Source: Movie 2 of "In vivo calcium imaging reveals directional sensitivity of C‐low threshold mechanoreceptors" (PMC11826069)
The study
The authors image calcium in genetically labelled C-low threshold mechanoreceptors (C-LTMRs), a class of C-fibre sensory neurons innervating hairy skin, in living anaesthetised mice, while mechanical stimuli (a rotating brush or von Frey filaments) are applied to the leg.

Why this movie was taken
It belongs to the punctate-stimulus experiments. The exposed L4 dorsal root ganglion of an adult TH-CreERT2 GCaMP6 mouse is filmed; after tamoxifen, tyrosine hydroxylase-positive neurons express the calcium sensor GCaMP6f (brighter when calcium rises). Three rows show von Frey filaments of 0.07 g, 0.16 g and 0.4 g applied to the leg on the same side; in the study each filament was applied at four leg positions. Left column: raw GCaMP signal (green). Right column: average signal over the whole video in grey, showing most labelled neurons, with ΔF/F (change from baseline) overlaid in green. Confocal with open pinhole, 10× objective, about 4 Hz; printed clock runs 0 to about 70 s. Scale bar 100 µm.

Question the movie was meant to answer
Does calcium in these neurons change during punctate stimulation of the leg, and does this differ with filament force?

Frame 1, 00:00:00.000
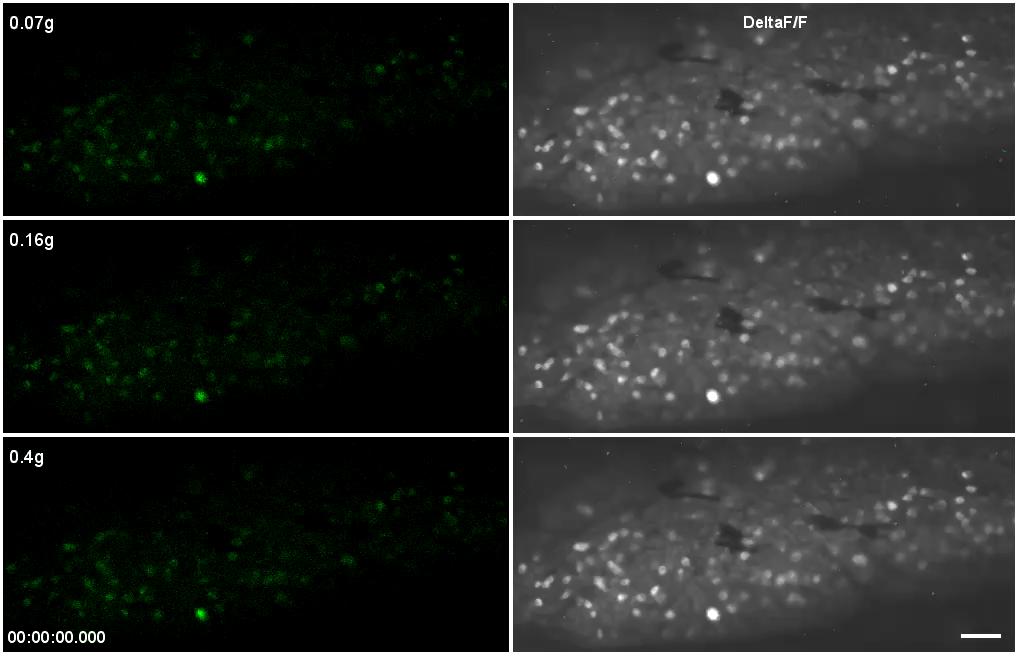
The labelled cells are sensory neuron cell bodies in the L4 dorsal root ganglion, mostly C-LTMRs. Each sends one thin unmyelinated axon branch to hairy skin and another to the dorsal horn of the spinal cord. From other work, their endings wrap hair follicles and respond to gentle, slow deformation, probably largely through Piezo2. If the endings depolarise enough, spikes travel to the ganglion and invade the soma, where voltage-gated channels admit calcium and GCaMP6f brightens. The soma therefore gives a slow readout of firing that began centimetres away, and only neurons whose receptive field lies under the filament should respond. The same cells recur in all three rows, so each force can be compared neuron by neuron.

At clock zero the population is at rest: somata give only dim raw GCaMP signal, and no soma carries an evident ΔF/F overlay in any row. The many bright somata in the grey panels show where labelled neurons lie, not current activity, because that image averages the whole video. One soma near the ganglion's edge is bright in all three raw panels; it probably has high sensor expression or raised resting calcium, since without a change from baseline its brightness is no evidence of firing.

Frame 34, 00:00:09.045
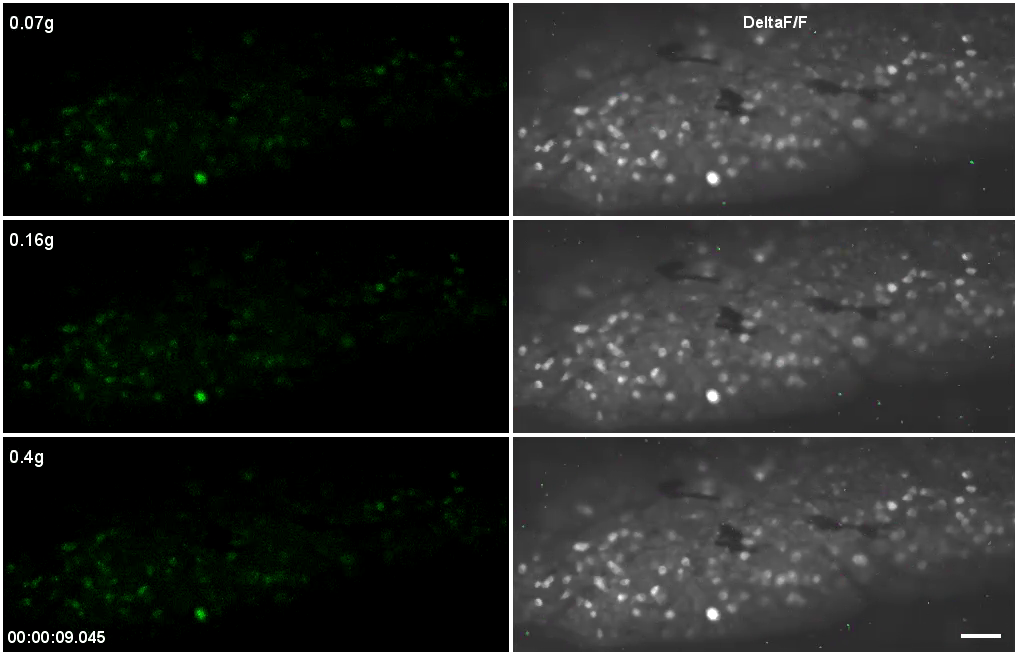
The labelled neurons stay quiet through the first nine seconds: no soma in any row shows a sustained rise in GCaMP6f signal or a cell-sized ΔF/F response. The few overlay specks are smaller than somata and lie mostly outside the ganglion, so they are pixel noise where baseline signal is near zero. The bright soma at the ganglion's edge also holds steady, which supports high sensor expression or raised resting calcium rather than a burst of firing.

This quiet suggests little ongoing spike activity, as expected of mechanoreceptors whose endings need skin deformation to depolarise. Isolated spikes could still go undetected, since one spike may admit too little calcium into the soma to stand out from the noise. The movie does not mark filament contact, so this is probably a pre-stimulus baseline, but it cannot yet be read as a failure to respond to any force.

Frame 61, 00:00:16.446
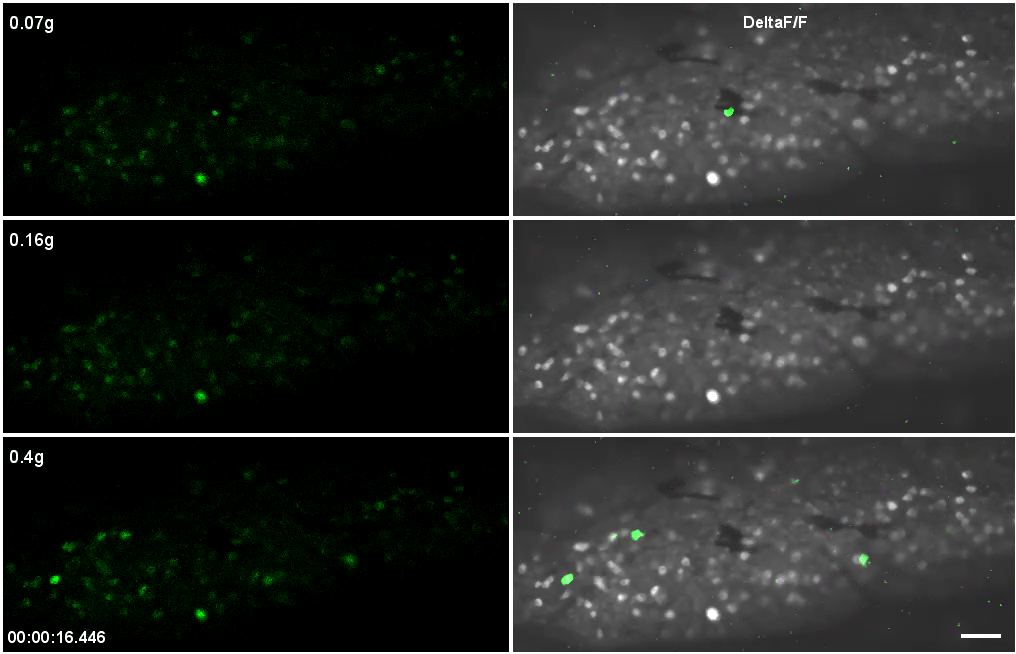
At 0.4 g, a few C-LTMRs now fire strongly enough to load their somata with calcium. Three separate somata gain cell-sized ΔF/F signals, matched by brighter raw GCaMP6f, and a few neighbours brighten more weakly, one of them after a brief flicker near 14.3 s. All were quiet about 1.1 s earlier. This near-synchronous onset suggests a shared trigger, probably filament contact with skin where their receptive fields overlap, opening mechanically gated channels and sending spike bursts to the ganglion. The responders are hundreds of micrometres apart, so neurons serving the same skin patch need not be neighbours here.

At 0.16 g no soma responds. At 0.07 g one small profile beside the dark patch lights up by 15.1 s and stays lit; the same site flickered at 0.4 g near 10.1 s and faintly at 0.16 g near 15.3 s. Its raw signal rises more than tenfold while the tissue around it moves by less than 1 µm, so this is a calcium transient, not tissue shift. In the study's brush movie of this same ganglion the site also lights up during strokes, so it is probably a touch-sensitive neuron, perhaps partly out of focus. Whether the filament drove it here is unknown, because contact is unmarked and spontaneous firing is possible. One contact cannot establish a force threshold.

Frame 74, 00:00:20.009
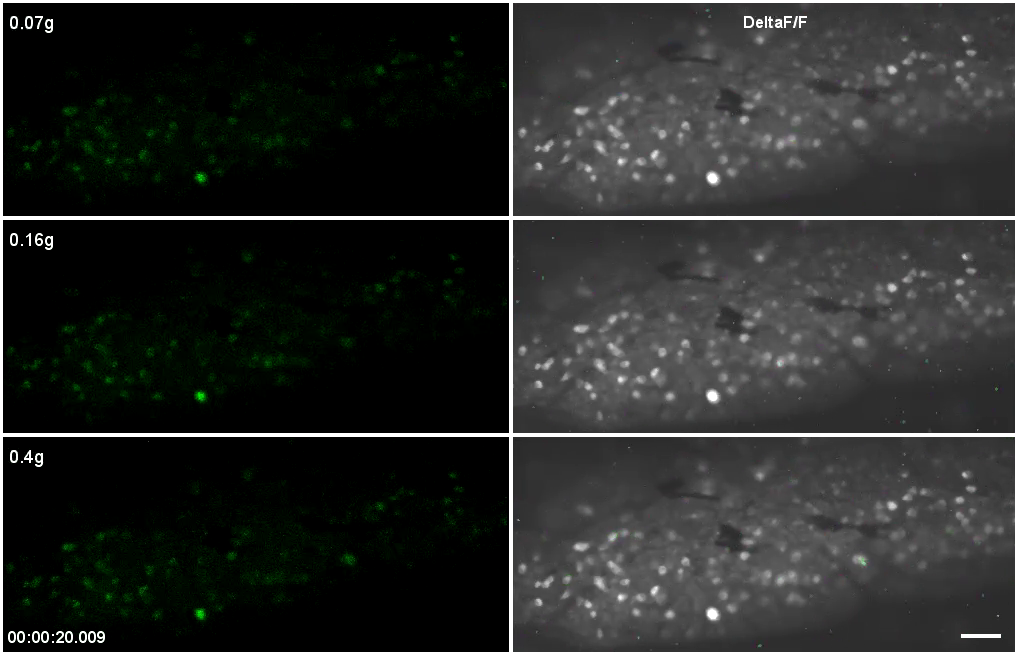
The 0.4 g responders return toward rest over about two seconds, so their spike burst was brief. A weakly brightening neighbour becomes a full responder by 16.99 s, and a ragged profile at the ganglion margin appears for about a second. The left-hand somata then fade and are almost at baseline by 18.91 s. Once firing slows, calcium pumps and intracellular stores probably clear the soma, and GCaMP6f follows with a short lag.

The right-hand responder behaves differently: its signal wanes, surges across the whole soma by 18.91 s, then fades by 20 s. C-fibre conduction from the leg should take only a fraction of a second, so slow axons cannot explain this delay. A second burst, perhaps at filament movement or removal, or an overlapping neuron could.

At 0.07 g the small profile also loses its signal by 18.91 s, after about three seconds. In other work C-LTMRs keep firing during steady indentation (PMC11753759), so a held contact could sustain such a transient, though spontaneous firing could too. Neurons at 0.16 g remain silent.

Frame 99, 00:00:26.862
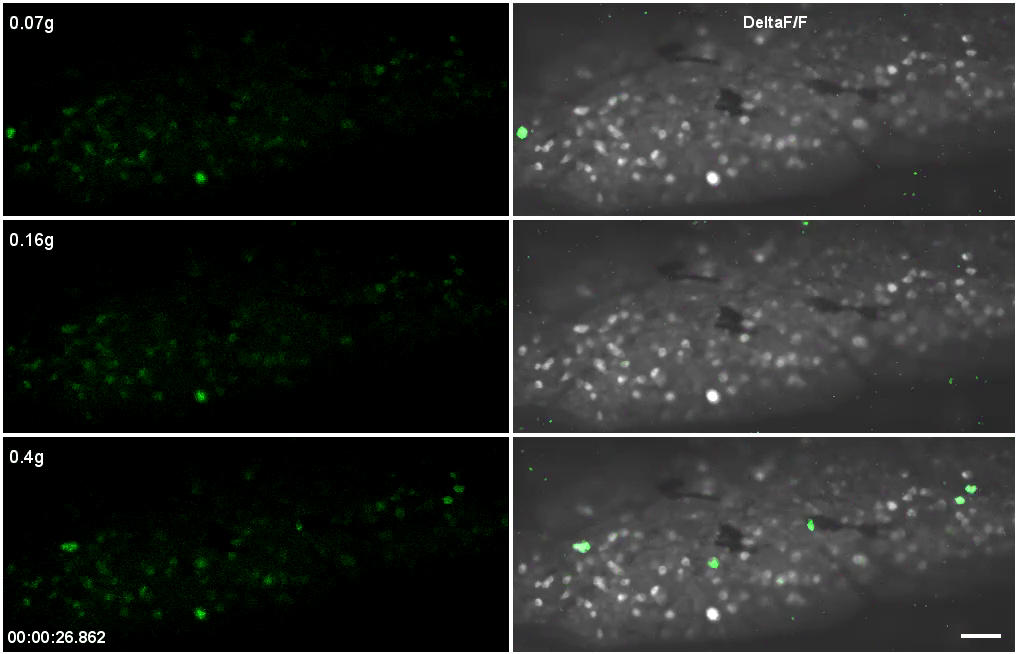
A second group of C-LTMRs now fires at 0.4 g. Its somata load with calcium abruptly, going from no response at 25.77 s to a paired or elongated profile on the left, one soma centrally and two at the far right by 26.86 s, all brighter in raw GCaMP6f. The earlier right-hand responder stays quiet, so the filament has probably moved to another leg position and deformed different receptive fields. A small profile beside a dark patch also brightens.

The lighter forces were active first. At 0.07 g, three scattered somata fire together at 20.56 s, most of their signal lasting about half a second, too brief for more than a few spikes. Two of the same cells fire together at 0.16 g near 23.0 s, so one contact position was probably shared by both filaments, and two other neurons join by 23.57 s; these are quiet by 25.77 s. At 0.07 g, one far-left soma then lights up alone from 26.31 s. Some C-LTMRs therefore probably respond to very weak contact, with 0.4 g recruiting more, perhaps by deforming more skin.

A profile at the upper margin appears from 22.8 s at 0.4 g and from 25.5 s at 0.16 g. It responds to strokes in the study's brush movie of this ganglion, so it is probably a neuron with a touch-sensitive receptive field.

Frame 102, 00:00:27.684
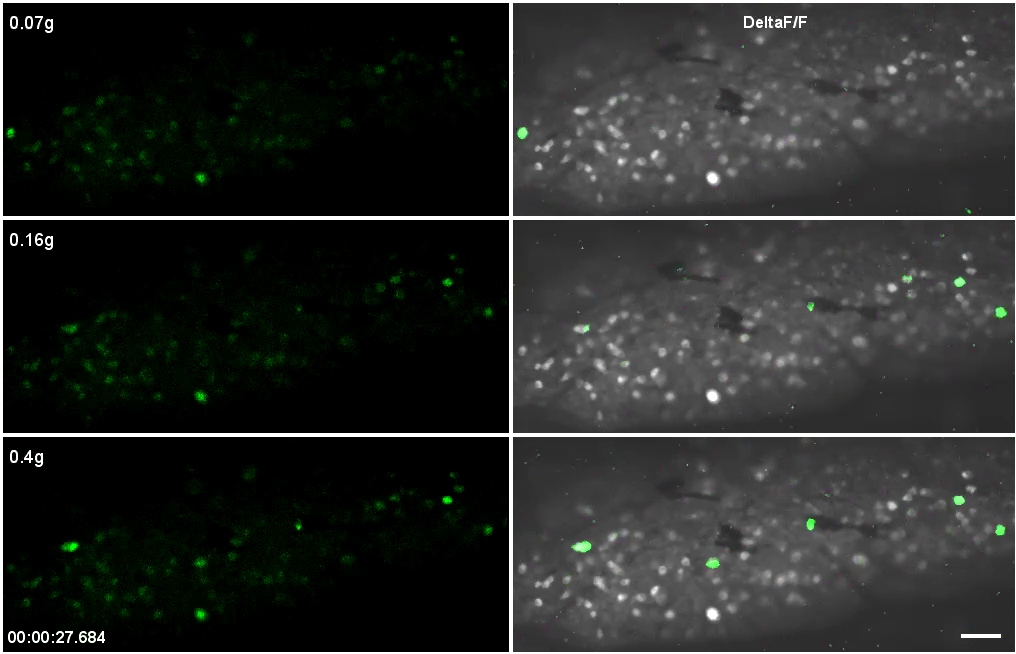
The same C-LTMRs now answer both 0.16 g and 0.4 g. At 0.16 g, two right-hand somata load with calcium between 27.41 and 27.68 s, with weaker signals in a left soma and the profile beside the dark patch. All four match cells active at 0.4 g, so both filaments probably pressed overlapping receptive fields. The central soma responds only at 0.4 g, and the left cell more strongly there, as expected if greater indentation recruits more endings and drives more spikes. Slightly different placement could do the same. Its repeated co-activation makes the dark-patch profile more likely a real neuron than tissue shift.

At 0.4 g, one far-right soma fades within about 0.3 s while its neighbour stays bright and another right-hand cell joins by 27.41 s. Perhaps the first fired only a few spikes, and the latecomer's ending was deformed later.

At 0.07 g, the far-left soma stays lit alone. It is silent at both higher forces, so it may reflect a different contact point or spontaneous firing.

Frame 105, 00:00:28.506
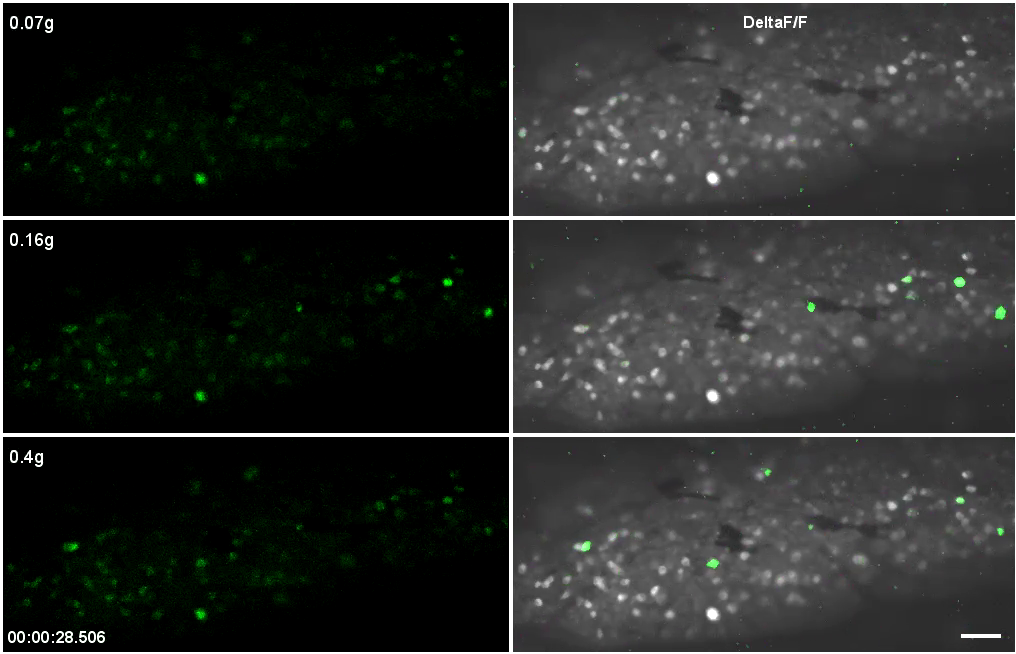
The 0.4 g response is now subsiding while the 0.16 g response persists. At 0.4 g, the right-hand somata and the dark-patch profile lose about half of their raw GCaMP6f rise by 28.51 s, and the left and central somata weaken more slowly, so calcium clearance is probably overtaking entry as firing slows. At 0.16 g, the two right-hand somata remain strongly loaded. They lit up slightly later in that recording, so this difference need not mean stronger drive from the lighter filament.

Recruitment is still changing. At 0.16 g, a small soma strengthens nearer the middle of the ganglion, while its neighbour responds at 27.96 s and weakens by 28.51 s, as it also does at 0.4 g, supporting overlapping receptive fields. The left 0.16 g cell falls silent. At 0.4 g, an upper-margin profile appears at 27.96 s, then shrinks; its raw signal rises several-fold while the surrounding tissue stays still, so it is probably another recruited neuron rather than tissue shift.

At 0.07 g, the lone far-left soma loses its ΔF/F signal after about two seconds, as expected of a brief spike burst, whether evoked or spontaneous.

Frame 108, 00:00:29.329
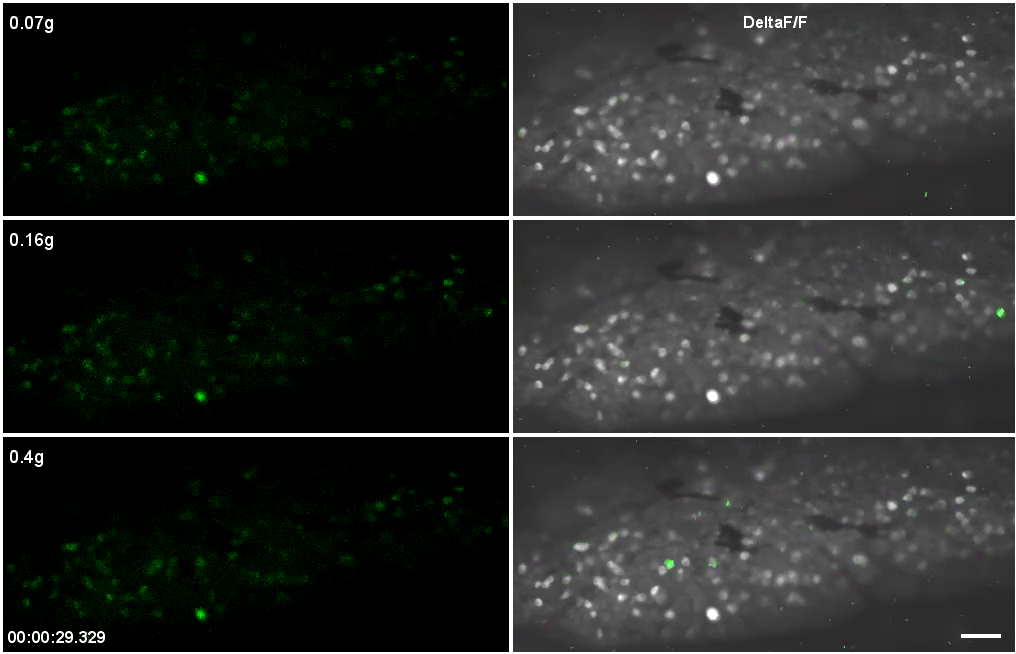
The C-LTMR response is now ending at 0.16 g too, as calcium removal outpaces entry in the shared responders. The dark-patch profile and the small soma beyond it fade away, the upper right-hand soma falls to a remnant by 29.33 s, and the far-right soma remains lit but is waning. The shrinking overlay means fewer pixels exceed the display threshold, not that the cells shrink. These neurons lit up later than at 0.4 g and fade later, so their transients last roughly two seconds or less at both forces. This supports an offset in timing rather than stronger drive from the lighter filament.

At 0.4 g, the right-hand cells return to rest first, then the left soma, while the central one retains a trace. Another soma, about 110 µm from it, lights up abruptly at 29.33 s as the others decline. Filament movement or removal could have triggered it, but so could spontaneous firing, and one frame cannot show whether the rise lasts.

At 0.07 g, the far-left soma is close to baseline and the population is silent.

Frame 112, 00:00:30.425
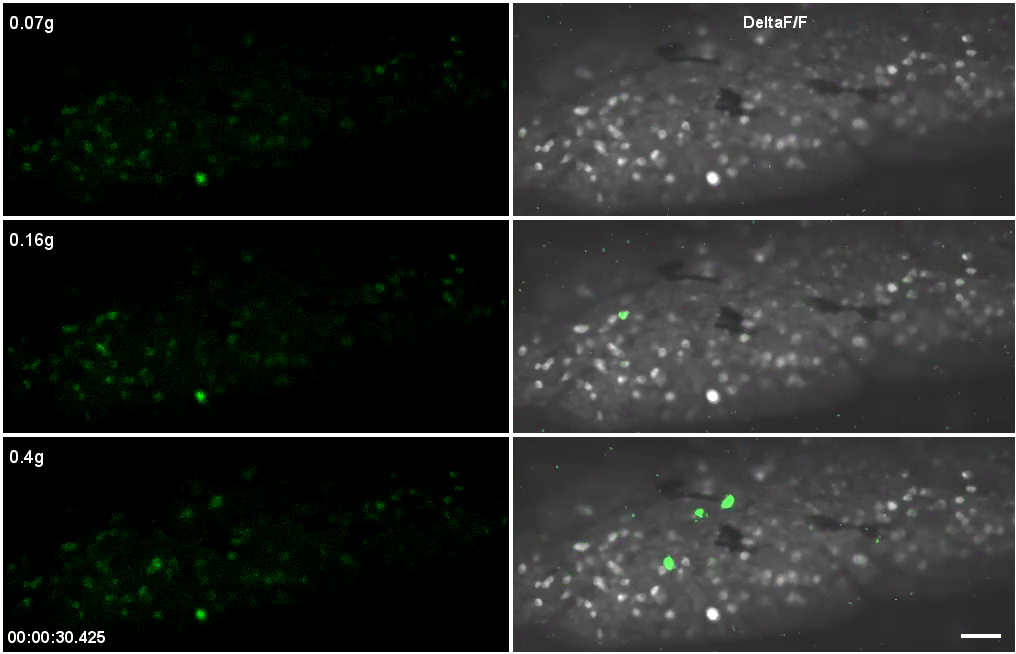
A third set of C-LTMRs is now firing at 0.4 g while the previous set has gone quiet. The soma that lit up at 29.33 s keeps a strong, enlarging ΔF/F signal for over a second, so it was a genuine transient. Two somata nearer the upper margin build from traces to cell-sized signals by 30.43 s, and raw GCaMP6f brightens too. GCaMP6f can report a spike burst's calcium rise within a fraction of a second, so this slower build-up suggests repeated spikes adding calcium faster than it is cleared. The central soma loses its trace. The change of cells probably reflects filament movement, removal or a new contact; spontaneous firing seems less likely for three cells overlapping in time.

At 0.16 g, the far-right soma returns to baseline by 29.88 s. A different, left-hand soma fires abruptly at 30.43 s, perhaps as another skin patch is deformed. At 0.07 g the neurons remain silent.

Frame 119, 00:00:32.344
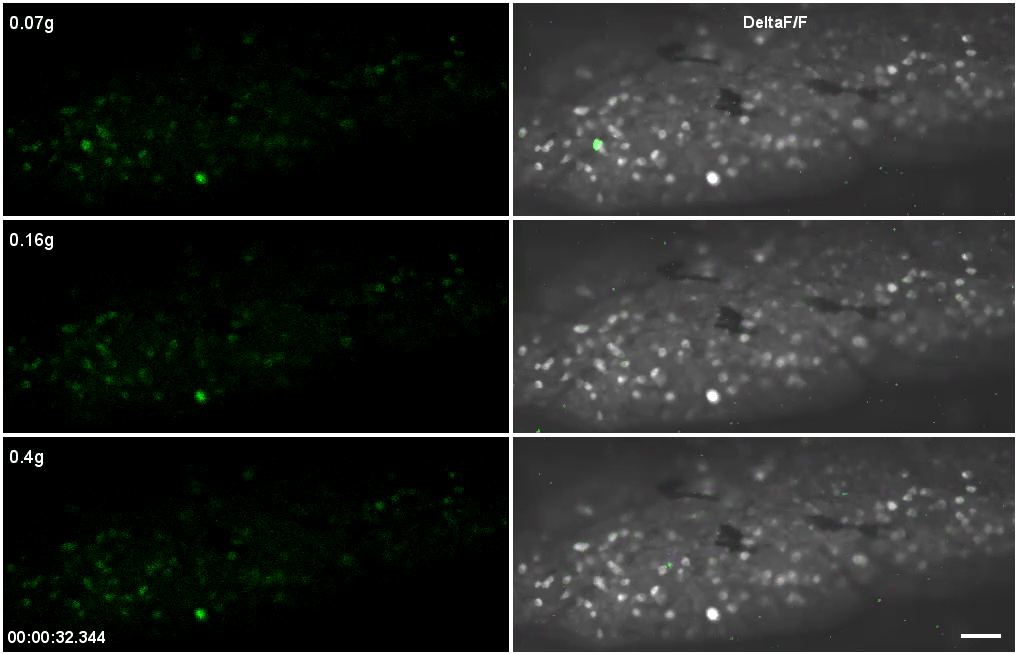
The third set of C-LTMRs at 0.4 g is now clearing its calcium. All three somata hold strong ΔF/F signals until about 30.97 s and shrink together by 31.80 s; only the soma that lit up at 29.33 s keeps a trace at 32.34 s. Their shared decline suggests that a common drive ended, with pumps then outpacing calcium entry. That soma's roughly three-second transient suggests longer or repeated firing.

At 0.16 g, two adjoining profiles join the left-hand soma at 30.70 s, with a weak far-right signal. The first soma drops to a remnant by 30.97 s, and all are quiet by 31.80 s. None matches the 0.4 g responders, so different skin was probably deformed. The briefer transients therefore cannot be attributed to force alone.

At 0.07 g, a left-hand soma begins loading at 32.07 s and brightens by 32.34 s, also in raw GCaMP6f. Even this light filament may drive a C-LTMR, but a lone responder could be spontaneous.

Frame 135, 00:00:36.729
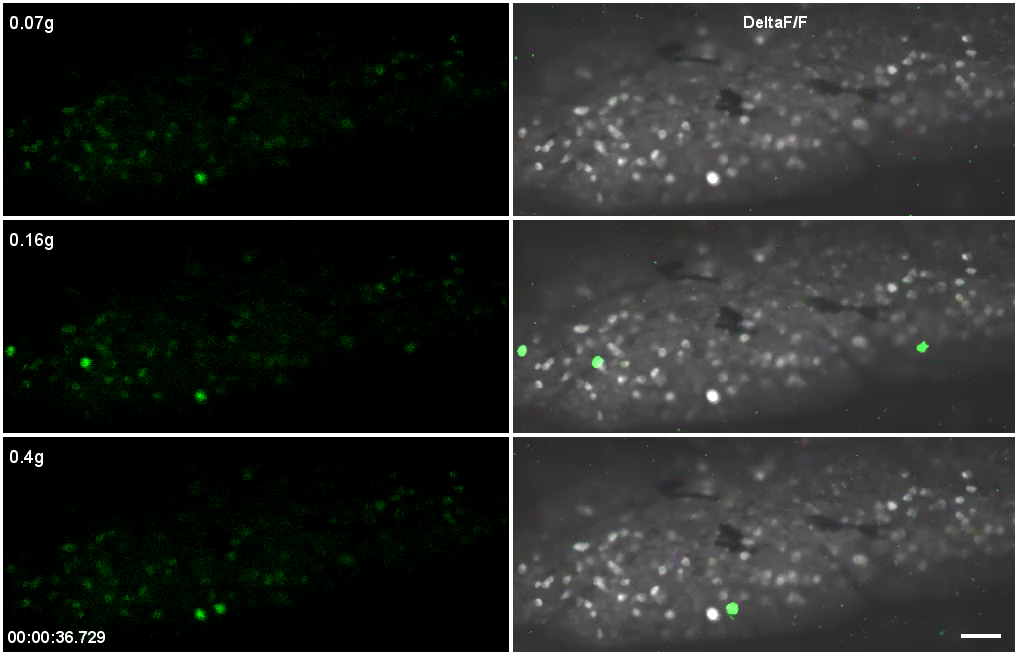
C-LTMRs at 0.07 g and 0.16 g have now reported from the same neuron. The left-hand soma active at 0.07 g loses its ΔF/F signal by 33.17 s while an adjacent soma is firing, and that one fades by 34 s. At 0.16 g the first soma loads strongly by 36.73 s, together with a far-left and a far-right soma, after a silent population at 35.91 s. This recurrence makes a mechanical trigger more likely than the spontaneous firing considered earlier, and suggests that the 0.16 g filament reached the same receptive field plus others. The far-left soma is also the one that fired at 0.07 g near 27 s. Different placement could explain the extra responders as easily as greater force. Earlier at 0.16 g, a soma near the middle of the ganglion fires briefly at 32.9–33.4 s.

At 0.4 g, the two upper-margin somata of the third set fire again: one from 33.17 s and the other from 33.99 s, both with raw GCaMP6f several-fold above baseline but weaker than the first time. Such re-firing fits renewed deformation of the same receptive fields. A soma beside the constantly bright one then fires abruptly by 35.63 s and still carries a strong signal at 36.73 s, while its bright neighbour stays steady. Higher force does not recruit more cells at every contact.

